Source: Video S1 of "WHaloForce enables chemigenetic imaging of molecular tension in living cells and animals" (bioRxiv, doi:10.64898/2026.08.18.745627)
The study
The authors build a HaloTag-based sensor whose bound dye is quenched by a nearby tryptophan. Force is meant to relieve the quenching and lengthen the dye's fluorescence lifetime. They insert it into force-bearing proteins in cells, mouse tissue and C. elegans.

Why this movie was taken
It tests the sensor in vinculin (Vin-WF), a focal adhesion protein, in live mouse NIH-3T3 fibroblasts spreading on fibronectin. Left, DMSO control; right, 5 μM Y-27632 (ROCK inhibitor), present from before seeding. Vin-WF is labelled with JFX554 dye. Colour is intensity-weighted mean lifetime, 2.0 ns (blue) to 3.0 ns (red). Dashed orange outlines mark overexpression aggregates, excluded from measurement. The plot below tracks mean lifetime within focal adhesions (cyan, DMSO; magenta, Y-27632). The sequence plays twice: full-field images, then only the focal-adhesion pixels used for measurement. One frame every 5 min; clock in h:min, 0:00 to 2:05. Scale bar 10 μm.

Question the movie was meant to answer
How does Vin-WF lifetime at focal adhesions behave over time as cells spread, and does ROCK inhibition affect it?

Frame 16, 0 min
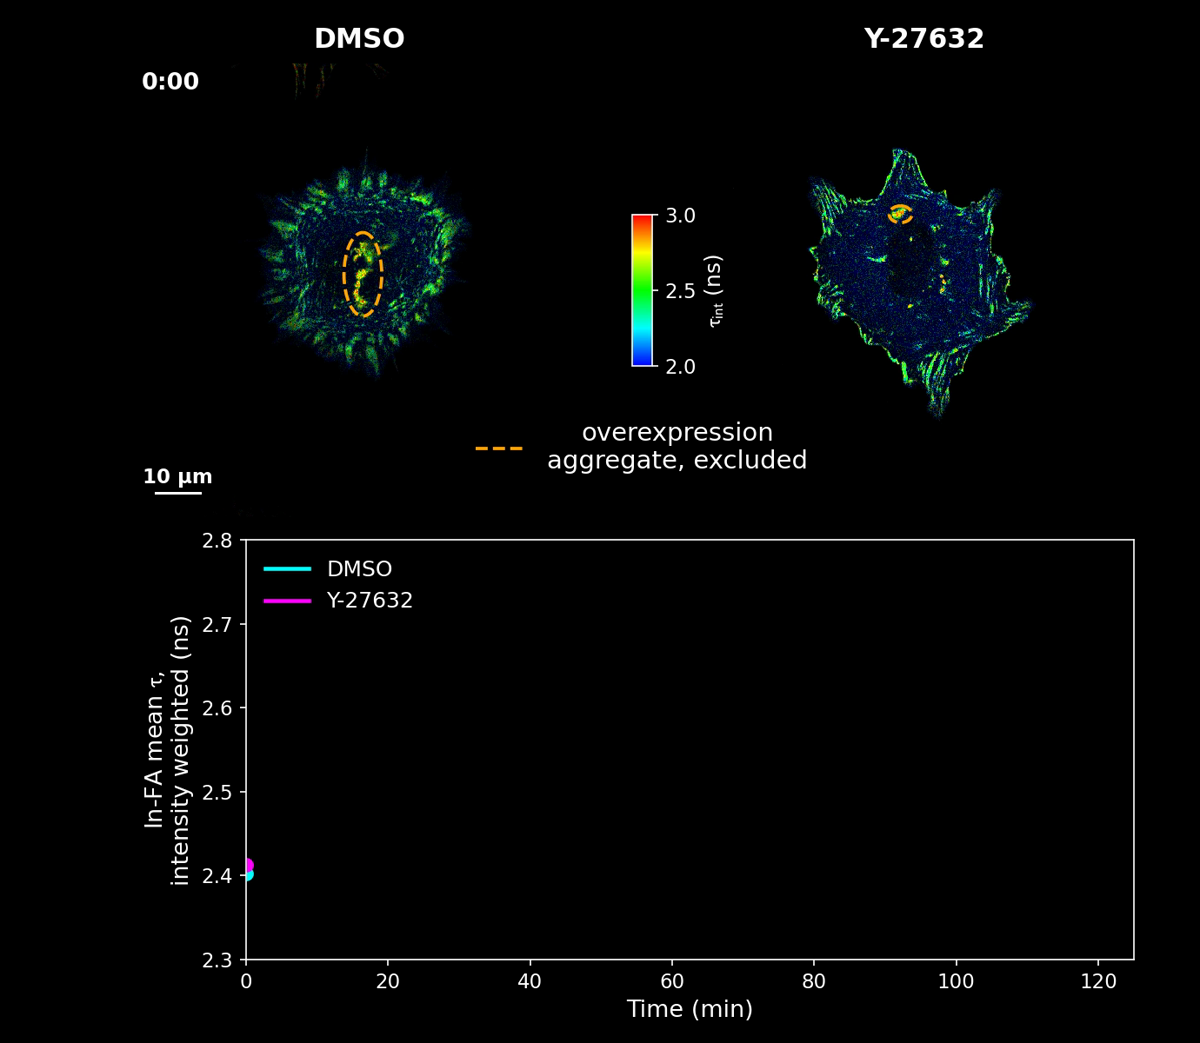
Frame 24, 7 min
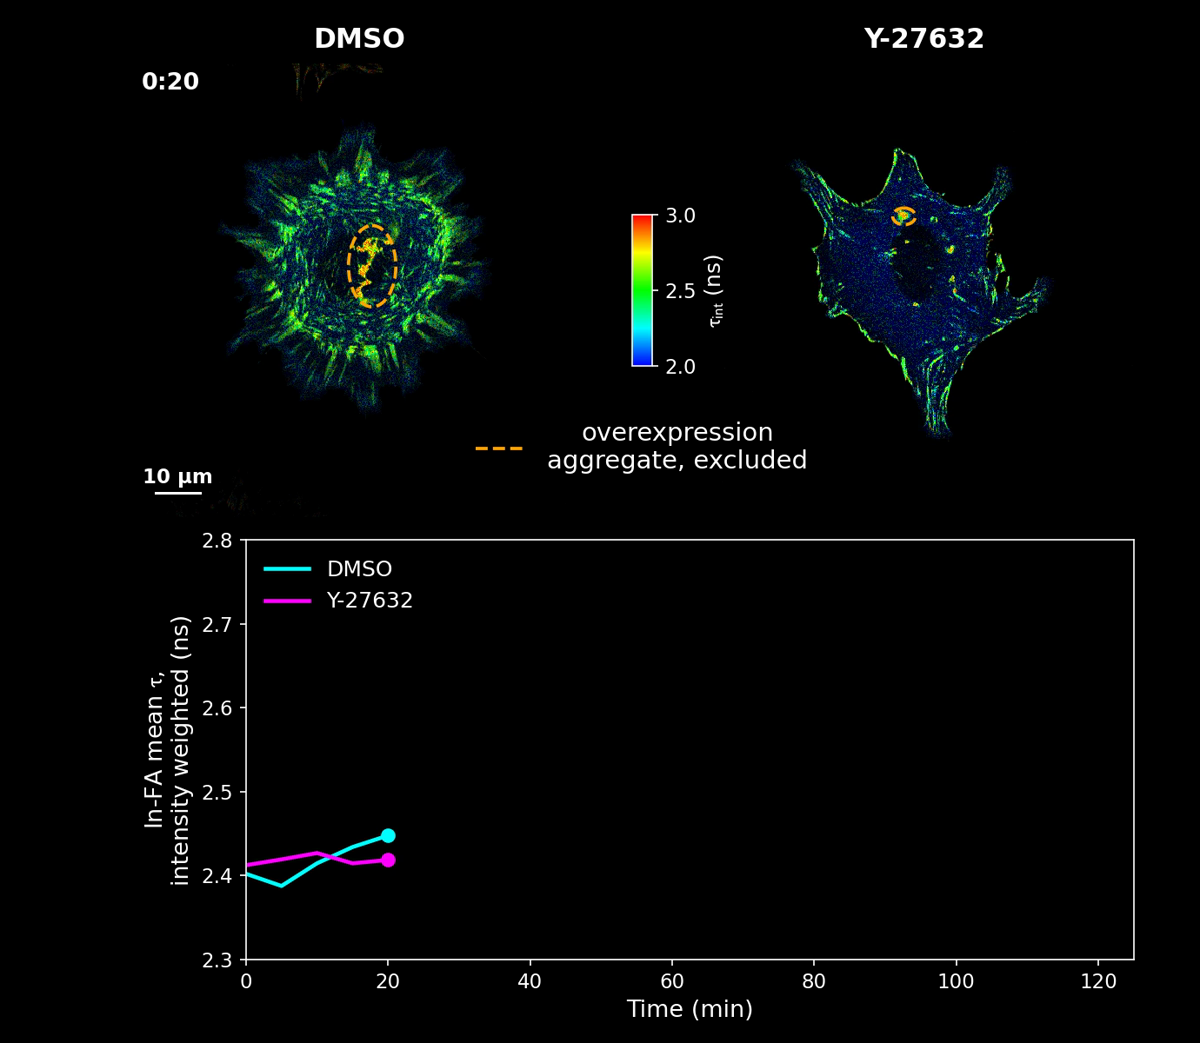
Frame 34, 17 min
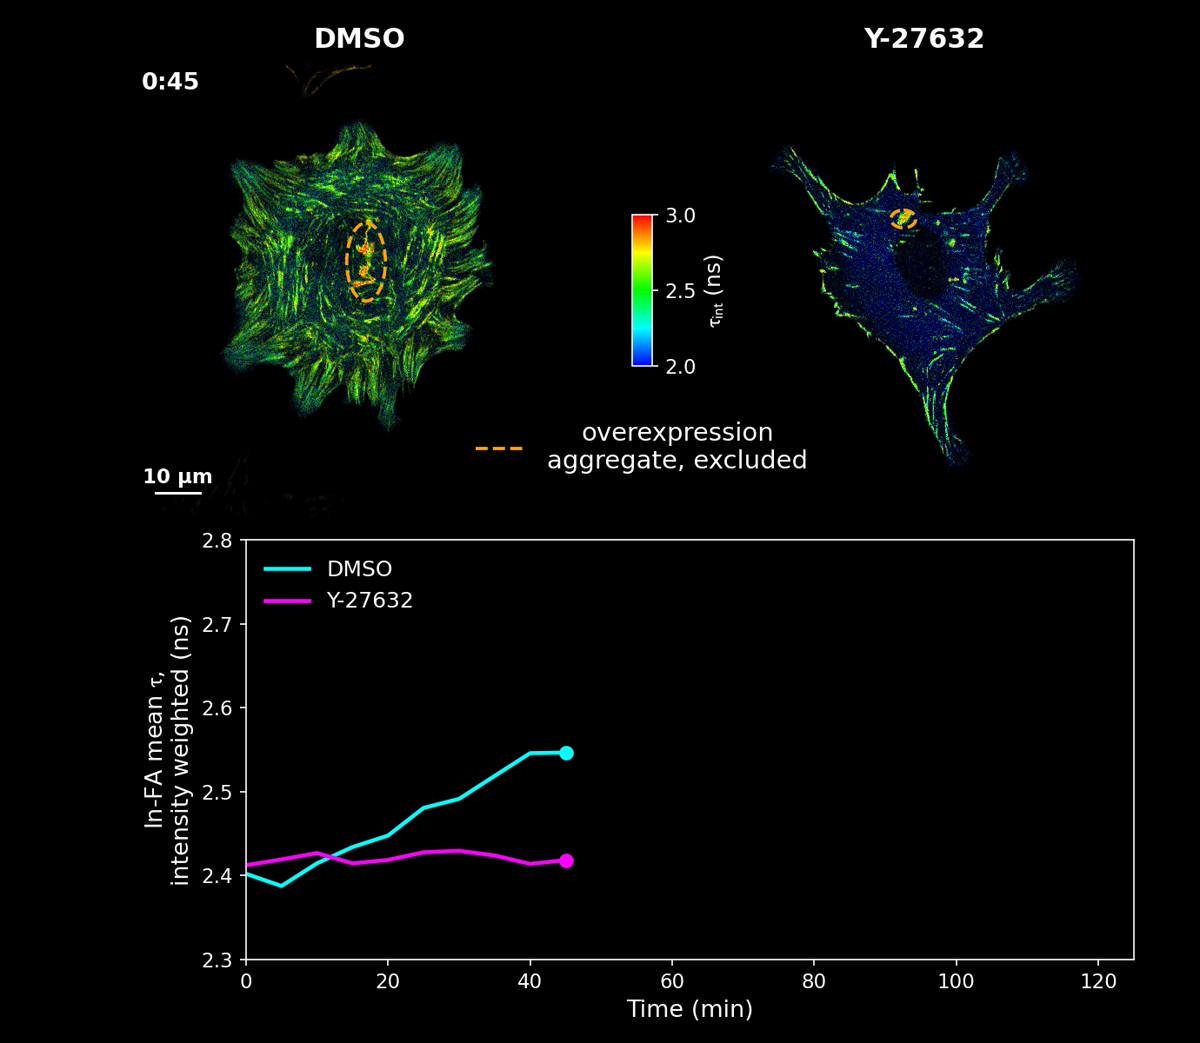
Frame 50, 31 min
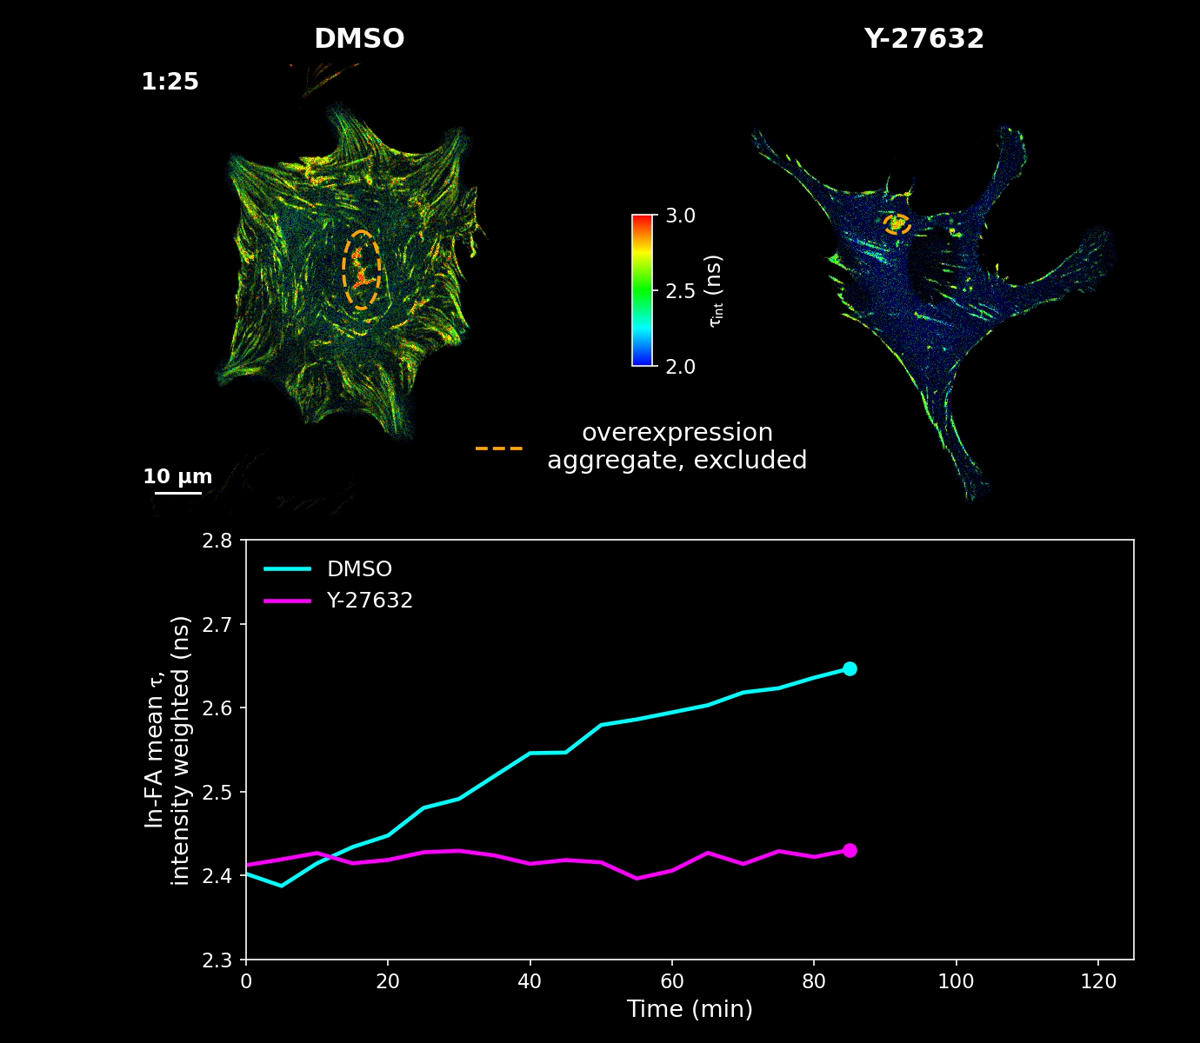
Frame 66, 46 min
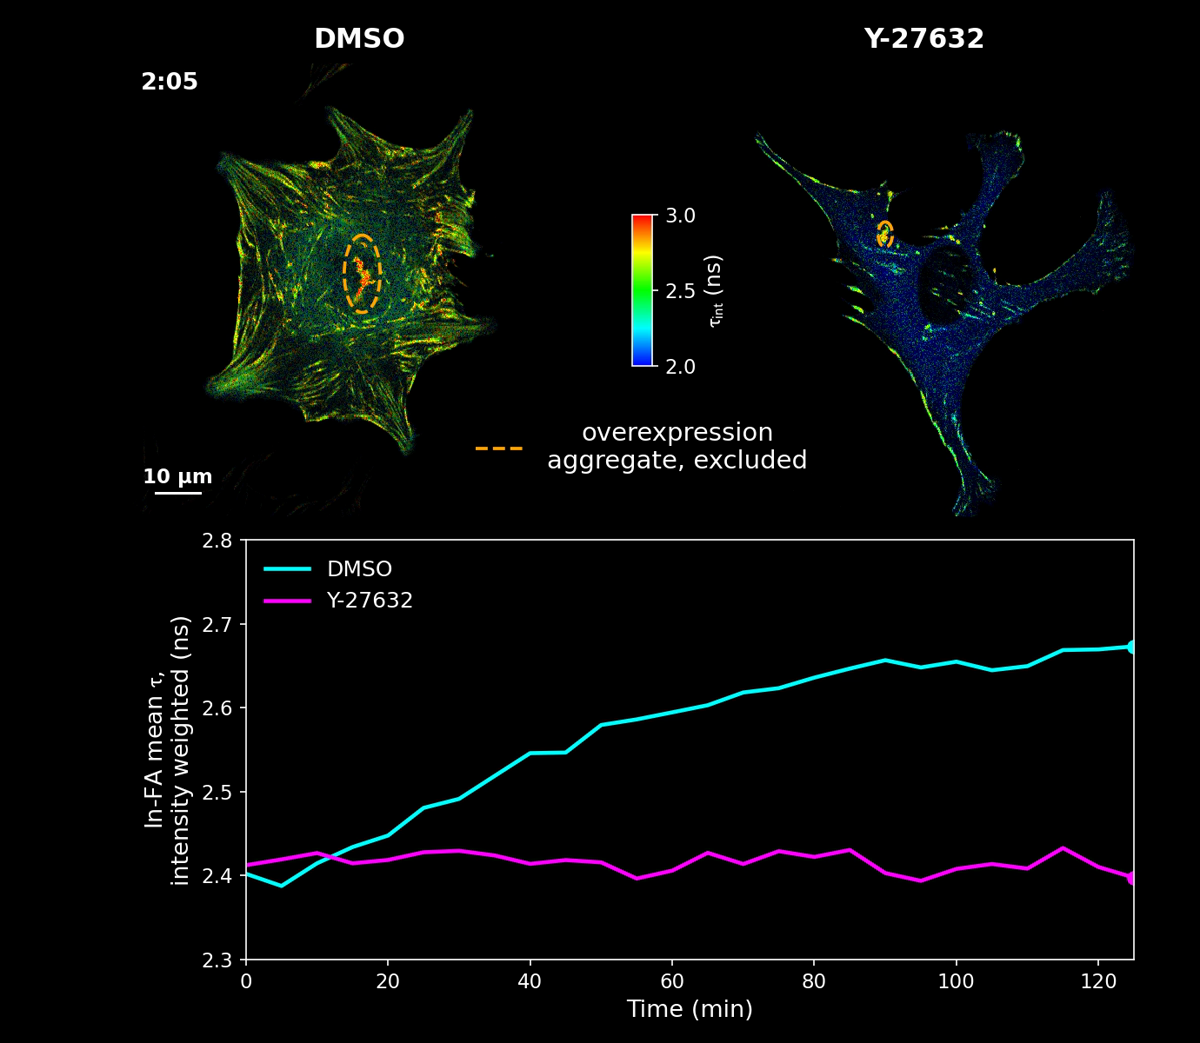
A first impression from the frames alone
Diffuse Vin-WF lengthens as much as adhesion Vin-WF, only in the DMSO cell. Frames: diffuse signal rises from about 2.09 to 2.39 ns (earlier notes) while adhesions rise from about 2.40 to 2.67 ns. The inhibited cell's body stays near 2.05-2.07 ns. Adhesions therefore exceed their own surroundings by about the same amount in both cells at the end (about 0.28 and 0.33 ns). Established: cytosolic vinculin is thought to be mostly autoinhibited and unloaded. Inference: a cell-wide, ROCK-linked change may be occurring. Candidates are a large pool of actin-bound vinculin or tiny adhesions, a general shift to open vinculin, thinning of the cell so that less cytosol overlies the basal layer, or a change in the dye's surroundings. The first two would be new biology; the last would undermine the tension reading.

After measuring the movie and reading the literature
Vinculin sensor signal lengthens between adhesions too
In one of one control fibroblasts filmed while spreading, a dye meant to report pulling on the protein vinculin changed between the cell's attachment sites about as much as on them; the one drug-treated cell did not change there, but it hardly spread further, so the cause and the role of the drug are untested.

The tests that would settle the cause cannot be run here: there is no tryptophan-free control, z-stack or actin-binding mutant during spreading, and only one cell per condition. What follows is an observation in 1 of 1 DMSO and 1 of 1 Y-27632 cells.

Vinculin joins integrin adhesions to actin. The movie shows a vinculin tension sensor lengthening its lifetime in adhesions as a control fibroblast spreads. The light between adhesions does the same. My colour decode reproduces the plotted adhesion curves. In the DMSO cell gaps away from adhesions and fibres go from 2.11 to 2.42 ns, against 2.41 to 2.68 in adhesions; in the Y-27632 cell gaps stay at 2.06. Nine gap definitions agree. The rise holds at matched brightness and barely changes with distance from bright structures, so it is not spill. A neighbouring cell shows no trend. Adhesions still lengthen after background subtraction, so the paper's adhesion result stands in this cell.

Two parts of the first reading weaken. The scale ends at 2.0 ns and over half the off-adhesion Y-27632 pixels lie at that floor, so adhesion contrast cannot be compared between cells. The ROCK link is confounded: the DMSO cell nearly doubled its area, while the Y-27632 cell was already flat and is flatter in lifetime than its group mean.

The leading inference is that flattening leaves less soluble, quenched vinculin and more bound, unquenched vinculin in the basal section. Spreading comes before the lifetime rise, and the thin edge ends longer than the centre. But one test went against a simple version. If soluble light were being lost, the nuclear shadow should fade with the rise; it does not change over the first 40 min, when most of the rise occurs, and only partly fades later. The excluded aggregate, which should bear no load, also lengthens from 2.69 to 2.83 ns, even where no outline is drawn. That keeps a dye-environment effect alive. The neighbour's brightness also wanders, so constant focus is not shown.

Fig 2f shows these cells, but in the text and figures I read the diffuse signal is neither quantified nor discussed. The nearest opened paper describes a slow juxtamembrane vinculin pool; seven searches found no report of diffuse vinculin's tension signal during spreading. Confocal lifetime stacks of Vin-WF and Vin-cpH through spreading would decide.

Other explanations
1. General shift of soluble vinculin to an unquenched or open state, about 0.20. For: the rise reaches the cell centre, and the shadow persists during the main rise. Against: open but unloaded vinculin need not unquench; no direct test.
2. Dye environment, dye handling or bleaching in that cell, about 0.18. For: the excluded DMSO aggregate, not expected to bear load, also lengthens, 2.69 to 2.83 ns, now measured in the second pass, which has no dashed outline (2.69 to 2.83 also). The Y-27632 aggregate region, a mixed window, moves too, 2.36 to about 2.48. The paper reports environment effects in CeVin-cpH and a small Vin-cpH rise with blebbistatin. Against: the neighbour shows no trend, and the Y-27632 gaps stay flat though its aggregate region moves. Light from around the aggregate may contribute.
3. Thinning or focus change alone, with an unchanged bound pool, about 0.17. For: area +92%. Against: displayed light rises about 2.5-fold, but a focus change could do this.
4. Spill of adhesion light or low-photon bias, about 0.05; checks speak against it.
ROCK dependence is separate and confounded: the Y-27632 cell was already flat at time 0 (area +16%). Its non-adhesion fibres shorten, 2.22 to 2.09.

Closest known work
Nearest: PMC2627934 (opened, passages): FRAP separates fast cytoplasmic vinculin from a slower juxtamembrane pool around adhesions. Same: non-adhesion vinculin is not one soluble pool. Left as new: a lifetime (possible tension) signal of diffuse vinculin changing during spreading.
PMC6053308 (opened, passages): Y-27632 changes cell-average FRET of a vinculin tension sensor at adhesions; not diffuse, not spreading.
PMC10335361 (opened, passages): subtracts cytoplasmic background to isolate adhesions.
PMC5384775 (opened, passages): states vinculin is closed in cytosol, some active at adhesions; detergent-resistant pool depends on stiffness.
PMC4040925 (opened, passages): cytosolic building blocks are uniform and unaltered by stationary adhesions; speaks mildly against rival 1.
PMC9150715 (opened by keyword): nothing relevant found.
PMC4491829 (abstract only): vinculin tension and adhesion area over time.

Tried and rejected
Lateral spill, chroma bleed and brightness bias: rejected. Gap-definition artefact: rejected over nine settings. Common instrument drift: neighbour shows no trend. Adhesion rise being only background: 0.23 of 0.26 ns remains. 'Equal contrast in both cells': not established because of the colour floor. My own claim that the DMSO nuclear shadow is lost: narrowed to a late partial fade. The matching Y-27632 shadow numbers in a check sit at the threshold I set and are not used; the dark Y-27632 nucleus is visible in checks. First decode included timestamp and aggregate and was replaced.

